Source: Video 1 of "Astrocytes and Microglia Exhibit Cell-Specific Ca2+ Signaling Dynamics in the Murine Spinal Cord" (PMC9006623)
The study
The authors use two-photon microscopy to record spontaneous calcium signals in astrocytes and in microglia of the mouse spinal cord, in acute slices (ex vivo; gray and white matter) and through a chronic window in anaesthetised mice (in vivo; white matter).

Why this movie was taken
It is the example of astrocytes in gray matter of an acute slice (label: Astroglia GM ex vivo, d0). Adult hGFAP-CreERT2 x GCaMP3 reporter mice received tamoxifen, so astrocytes express the cytosolic calcium sensor GCaMP3 (brighter when calcium rises). Longitudinal 250 µm slices, perfused with carbogenated saline at room temperature; dorsal horn gray matter; no stimulus is described. Single panel, false colour; the colour scale is not explained, but appears to run from dark blue (low) through green to white (high). The printed clock runs from 00:00 to 04:50 min over 125 frames, about 2.3 s apart if evenly spaced. Scale bar 20 µm.

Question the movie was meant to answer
Does astrocyte calcium change over time in unstimulated gray matter, and if so where in the cells and how?

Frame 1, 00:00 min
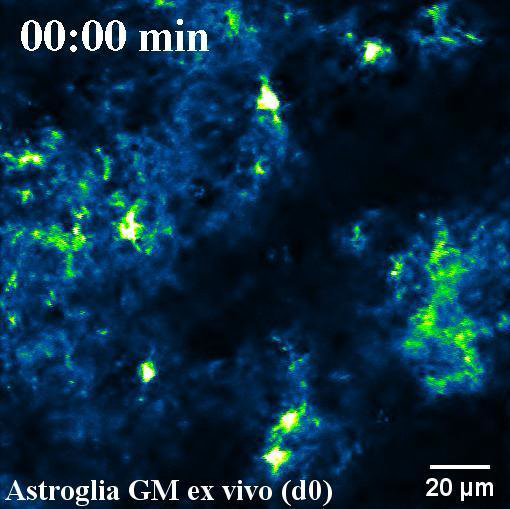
Protoplasmic astrocytes of the dorsal horn each have a small soma, a few main branches and a spongy mesh of fine leaflets that wraps synapses and, through endfeet, contacts vessels. From other work, their calcium rises mainly when Gq-coupled receptors for ATP, glutamate or noradrenaline drive IP3-triggered release from the endoplasmic reticulum through IP3R2, supplemented in fine processes by entry across the membrane and by mitochondrial efflux; SERCA and plasma-membrane pumps then clear it. In this slice, cut off from brain and periphery, any signals must come from the astrocytes themselves or from remaining local activity, and the movie asks whether and where they arise.

At the start, GCaMP3 is unevenly bright. Several compact somata, under 10 µm across, saturate the scale, some with stubs of process, while a dim mesh between them is probably leaflets at low calcium. One territory, some 60 µm long, glows through its branches and mesh without a dominant soma, so it may be caught mid-rise. Dark expanses probably hold astrocytes without the reporter or tissue such as neuronal somata. A single frame cannot separate high calcium from abundant sensor, since a soma simply holds more cytosol than leaflets; only change over time will.

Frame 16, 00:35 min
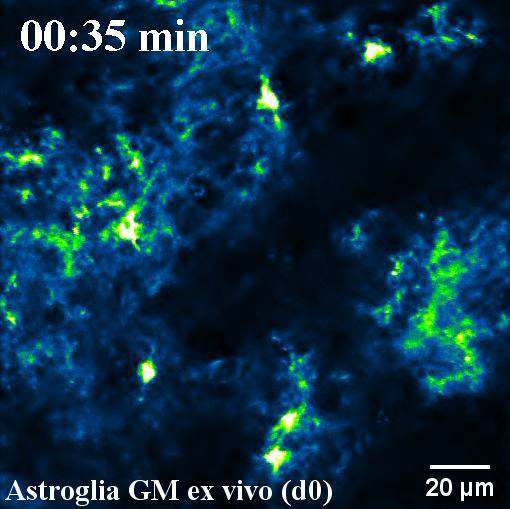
The astrocytes are signalling without a stimulus, mainly in small compartments of their processes rather than as whole cells. A patch of mesh brightens by 00:11 and is fading by 00:35. A process spot, about 22 µm from the nearest bright soma, flares from 00:18 and saturates by 00:25; some 10 s later, between 00:32 and 00:37, an arm about 10 µm long lights beyond it. A thin branch of the same cell lights in its middle around 00:26-00:28, while the stretch nearest the soma stays dim, so this signal did not visibly leave the soma. A patch below this cell appears by 00:18 and has largely faded by 00:35, and one beside the large territory comes on and stays on. Because neighbouring structures hold still, these are probably GCaMP3 reporting calcium, not drift.

The scattered sites and staggered onsets argue against one wave crossing the network. They fit local IP3R release or membrane entry, perhaps with short-range regeneration where signals spread; the movie cannot tell which. In other dorsal horn slices, blocking action potentials left the rate of spontaneous astrocyte soma signals unchanged (PMC8252791), so neuronal firing may not be needed here either. Somata look constant, but saturation would hide further rises. The large territory barely changes, so my mid-rise guess looks wrong: abundant sensor or sustained calcium is likelier.

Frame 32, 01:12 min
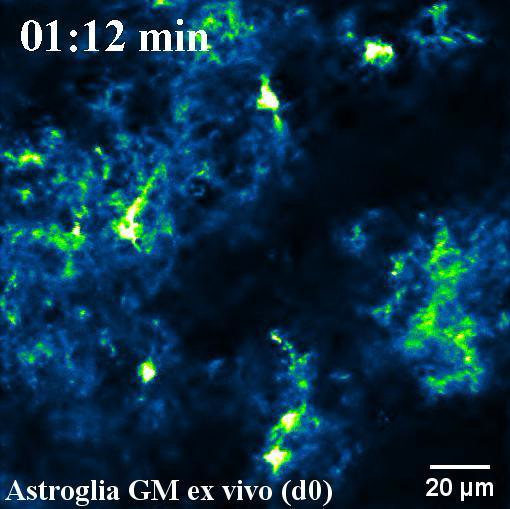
A calcium signal now moves outward along a main branch of the bright astrocyte whose neighbouring spot flared earlier; it is the same branch that lit faintly in its middle before. The branch brightens a little next to the saturated stem by 00:53. A stretch 10-12 µm from the soma's centre then jumps at about 01:00, and the next 7 µm, out to 20 µm, follow almost together by 01:04. That is at least 2 µm/s and close to the limit of this frame rate. The branch already carried GCaMP3, so this is calcium, not growth. A delay at one point and then a rise along the whole next segment suggests regenerative IP3R release, with one site triggering the next, more than passive diffusion; the saturated soma hides whether it started there.

Meanwhile the earlier flare, on a neighbouring process, holds until 00:53, then collapses by about 01:03, presumably as SERCA and membrane pumps outpace release. Because the branch rises as the flare falls, one cell's neighbourhood contains independent compartments, the flare lasting a little over half a minute.

Elsewhere, a mesh patch about 20 µm wide comes on from about 00:50, and a distal process tip by 01:12. The margin of one soma also brightens from 00:42, so my "somata look constant" was too strong. The large territory stays steady.

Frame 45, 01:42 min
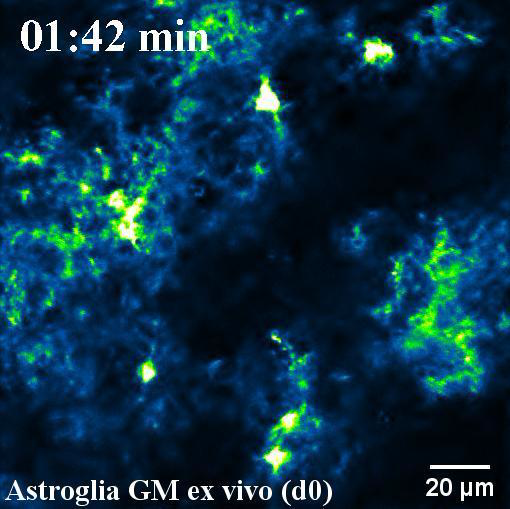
The bright astrocyte is shifting calcium between compartments. Along the branch that carried the outward signal, only the tip, beyond about 20 µm, drops sharply by 01:28-01:33, and it partly recovers by 01:38. The middle loses about a fifth of its signal and stays well above its earlier level, while the base climbs to saturation. The last part to light is thus the first to dip. Thinner processes have more membrane per volume, so pumps may empty them faster, or release may persist only near the soma; the sustained base favours continued release or entry. As this happens, a lobe about 10 µm from the soma, faint at 01:12, climbs over some 20 s to saturation by 01:42. A speck farther into the mesh also rises from 01:28. The lobe could be recruited by IP3 or calcium spreading from the branch base, or respond to its own local transmitter; the movie cannot separate these.

Elsewhere, a tuft beside a round dark profile, possibly a neuron or small vessel, peaks around 01:17-01:21 and is nearly gone by 01:33. One neighbouring wedge-shaped soma nearly doubles its saturated area from about 01:28, while two other compact somata do not change. That strengthens the evidence that somata also signal, more slowly, and argues against a general focus shift. The large territory remains steady.

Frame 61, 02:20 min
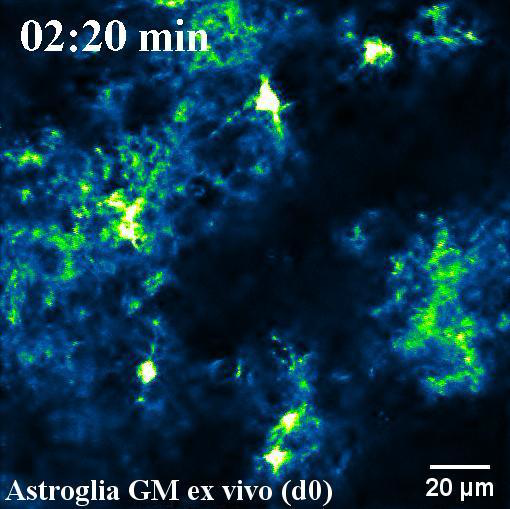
A second astrocyte, the one with the wedge-shaped soma, is now raising calcium in several processes at once, closer to a cell-wide response than the isolated patches so far. A short stub lights by 01:49-01:56, then a thin beaded process about 18 µm long emerges while the lower process brightens. The beaded process lights from its outer part inward: its far end and middle rise by 01:54-02:00, the part next to the soma only by 02:08-02:15. It was therefore not filled from the soma; local input or release sites along it are likelier, perhaps on top of a shared rise in IP3. A slight focus shift could contribute.

In the first bright astrocyte, the spot 22 µm from the soma that flared in the first half-minute fires again at the same place, peaking around 01:57 and fading to about half by 02:20, so this is a recurring hotspot. The recruited lobe stays saturated until 02:13 and shrinks by 02:20. The patch beside the large territory, lit since about 00:18, goes out by 01:59 after more than 90 s, so durations vary widely.

Near the small round soma, a process and a spot within 10 µm brighten first, by 01:49, then a patch some 30 µm away by 01:56, and the soma enlarges only from 02:00 to 02:13. The soma follows its processes, but no wave visibly crosses the gap from the distant patch.

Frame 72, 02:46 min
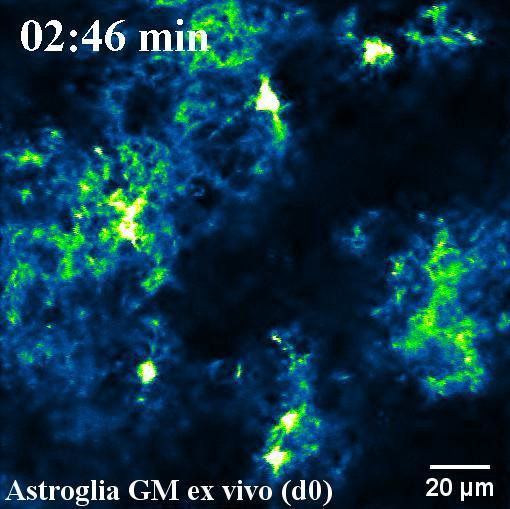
The wedge-shaped astrocyte's response is breaking into separate parts, so my "closer to a cell-wide response" now looks too strong. Its thin beaded process peaks around 02:29, then loses about half of its rise by 02:48, while the lower process ends the interval brighter and fuller. A shared IP3 rise could have started both, with local release and pumping setting how long each lasts. The lower process fluctuates throughout, however. These opposite changes beside one soma are hard to explain by a focus shift alone.

About 28 µm from that soma, a mesh patch widens from about 02:29 and sends a short arm toward the cell, without a visible front bridging the gap.

In the first bright astrocyte, a fine peripheral spot about 27 µm from the soma climbs to saturation by 02:41, as the central branches barely change. This supports leaflets or fine processes signalling on their own. Near the small round soma, the spot about 10 µm below it dims from about 02:29 onward, consistent with calcium clearance, whereas the patch some 30 µm away dips around 02:36 and is back by 02:46. The two evidently follow separate schedules.

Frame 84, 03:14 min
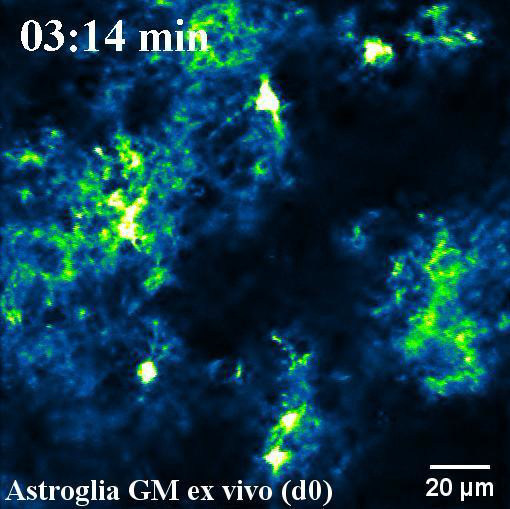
The first bright astrocyte is firing its hotspot for a third time, about 70 s after the second. The process cluster 22 µm from the soma, the same place that flared from 00:18 and again at 01:52, begins rising around 03:00, its core saturates by 03:07, and it stays high. It now spreads through a wider stretch of surrounding mesh than before. Return to one place fits a fixed release or entry site, or a terminal that keeps releasing transmitter. No front crosses from the central branches, which barely change, so release or entry probably started locally. The fine peripheral spot beyond it also remains lit, so some small sites hold calcium for half a minute or more.

The wedge-shaped cell moves calcium differently: its lower process peaks around 02:57, and its middle part dims from about 03:00 while the thin far tail brightens slightly and the soma stays saturated. The process is therefore not simply clearing from the far end inward. The mesh patch 28 µm away also dims by 03:14, as a smaller spot about 23 µm from the soma, beyond the lower process, strengthens from 02:55. Opposite changes around the same soma argue against a focus shift or a cell-wide signal.

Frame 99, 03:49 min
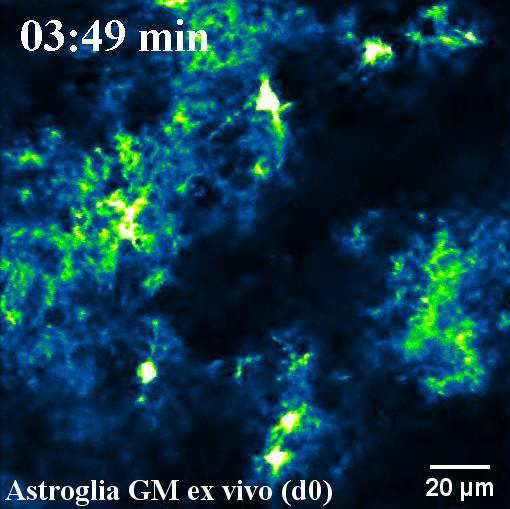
Other sites that fired earlier are now switching on again, as the first bright astrocyte's hotspot clears. The mesh patch about 28 µm from the wedge-shaped soma, which had dimmed by 03:14, rises again by 03:37 and stays lit. The soma's short side stub also returns by 03:44 and is strongest at 03:49. Such repeats would fit fixed release or entry sites that refill and recover between events, or a nearby terminal that keeps releasing transmitter; the movie cannot tell which.

The wedge-shaped cell's lower process shows a thin far tail by 03:21, and its middle part starts brightening again only by about 03:46, so the earlier dimming was a fluctuation rather than lasting clearance. Its beaded process also brightens again. The spot 23 µm from the soma, elevated since about 02:55, is brightest at 03:49.

The large territory is not wholly silent: a spot about 2 µm wide inside it, dim until then, switches on between 03:23 and 03:35 and stays near saturation, while the rest of the territory barely changes. In the first bright astrocyte, the hotspot cluster and fine peripheral spot fade from about 03:25 while the central branches stay bright. Calcium there is cleared locally, without the whole cell shutting down.

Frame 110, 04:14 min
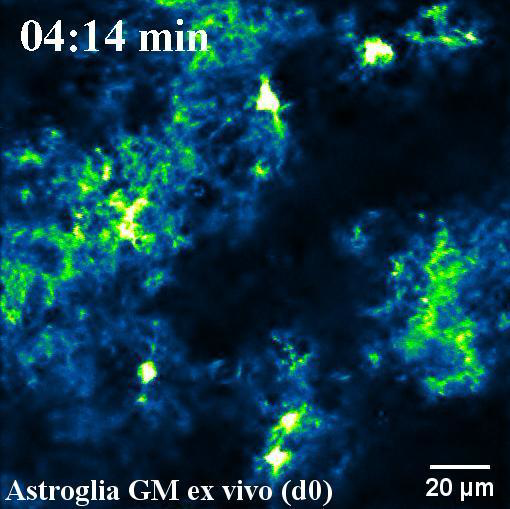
The first bright astrocyte and its surroundings light two neighbouring patches of mesh in sequence, toward the wedge-shaped cell. As the hotspot cluster goes on fading, a stretch of mesh beside it, about 24 µm from the first soma, comes up almost together between 03:56 and 04:00. A second, dimmer patch about 10 µm farther on rises around 04:07 and peaks by 04:14. The strip between them hardly brightens, so two local events in sequence fit at least as well as IP3R release recruiting one leaflet after another. The second patch lies about 32 µm from either soma and the two meshes blend there, so it is unclear whether any signal crossed between cells.

A process spot about 20 µm from the first soma saturates independently by 04:05 and holds, while mesh on the soma's opposite side dims. The wedge-shaped cell's side stub and lower process also fade, so its restarted signals are again short-lived.

Beside the large territory, a new spot switches on by 03:58, within about 5 s, and holds. The spot inside that territory stays near saturation and the rest remains steady.

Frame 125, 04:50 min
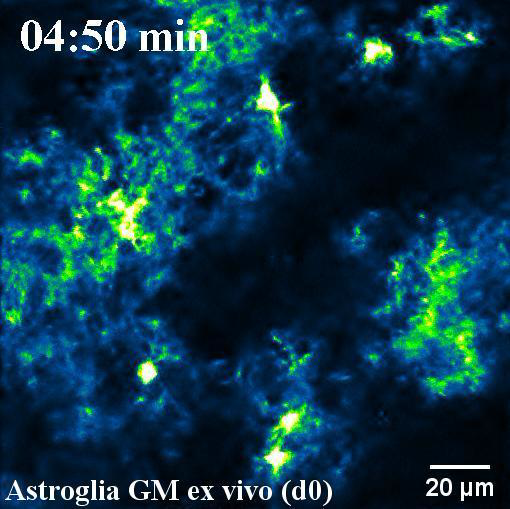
The astrocytes are still starting local signals at the end of the recording, several of them at places that fired before. Beside the small round soma, a side branch 6-8 µm away begins to rise by 04:26, is clearly lit by 04:31 and is still lit, though weaker, at the end, while a separate spot about 24 µm from the soma comes on from about 04:21. The soma is saturated, so its part in this is unknown.

In the first bright astrocyte, mesh about 14 µm from the soma, which was lit around 03:45, switches on again between 04:31 and 04:38 and holds. The lobe about 10 µm away, probably the one recruited earlier, saturates again as the 20 µm process spot fades. The patch beside the large territory, dark since about 02:00, returns by 04:40. The wedge-shaped cell's side stub lights for a third time as the recording ends, which strengthens the case for recurring release sites or inputs. The low signal in the mesh between these cells dims, leaving its ownership unresolved.

Without stimulation, then, calcium here changes mainly in process compartments, from several seconds to over a minute and in places for minutes, with occasional spread. Saturation leaves somatic signalling undersampled. The large territory stays mostly steady, apart from one small site within it.

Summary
The protoplasmic astrocytes raise and clear cytosolic calcium in small process compartments, each largely on its own schedule. In other work, IP3R2 release and membrane entry drive such rises, and small isolated events survive loss of IP3R2 (PMC12293227); this movie tests no source. A process spot 22 µm from the first bright soma is the clearest hotspot: it fires from 00:18, again at 01:52 and again at 03:03, at the same place, each event lasting roughly 20-40 s. At 01:00-01:04 a signal passes from 10 to 20 µm along one branch of that cell, at 2 µm/s or faster; the tip dips within half a minute, while the base stays high for the rest of the movie. A nearby lobe saturates by 01:42. From 01:49 the wedge-shaped astrocyte lights several processes, the beaded one from its outer part inward, and these soon go separate ways. Its side stub fires at 01:52, 03:44 and 04:50.

Not every signal is short. A patch beside the large territory holds for over 90 s, and a mesh patch that came on around 00:50 is still lit at 04:50. The large territory stays mostly steady, but one small spot inside it switches on at 03:23-03:35 and stays on.

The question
Yes: GCaMP3 reports spontaneous calcium changes, mainly in branches, fine processes and mesh. They are usually local and unsynchronised, mostly lasting several seconds to over a minute, with some sustained for minutes and a few spreading. The hotspot, bright at 00:35, dark at 01:24 and bright again at 01:57 and 03:14, shows this best, with the branch that extends at 01:12 but not at 00:00. The movie is clear on whether calcium changes, but only partly on where and how. Some somata enlarge their saturated area while others do not, so somata do signal, but saturation hides most of it. Fine mesh cannot always be assigned to one cell. Sideways drift is very small, yet small focus shifts may contribute without a reference marker, and nothing here identifies the calcium source. One field cannot give typical rates.

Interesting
First, much of the mesh near the first bright astrocyte and above the wedge-shaped one is brighter at the end than at 00:00, while one bright structure at the edge of the field steadily loses about half its brightness. Calcium may be ramping up through network activity, slice stress or laser exposure. The brightening is clear, its cause is not; slow focus drift is possible, as the darkest tissue brightens slightly too. The matching white-matter slice movie dims instead, so a rise is not a general effect of this imaging. Test: add a calcium-insensitive marker, take stacks and vary laser power.

Second, several sites fire repeatedly, above all the hotspot and the stub. Fixed release sites or recurring inputs would explain this. Confidence is good that the places repeat, low on why. In other dorsal horn slices, tetrodotoxin did not change the rate of spontaneous somatic events (PMC8252791), so firing neurons may not be the input, though this was not tested in processes. Test: record longer, then apply tetrodotoxin with receptor blockers, remove external calcium, or use IP3R2-deficient mice.

Third, the large territory stays bright while its neighbours fluctuate. It could hold abundant sensor, or sustained calcium in a stressed or distinct astrocyte. The steadiness is clear apart from the one spot and a slow rise of about a fifth; the explanation is open. Test: use a ratiometric or lifetime calcium sensor, calibrate with ionomycin and calcium chelation, and then stain for reactive markers.

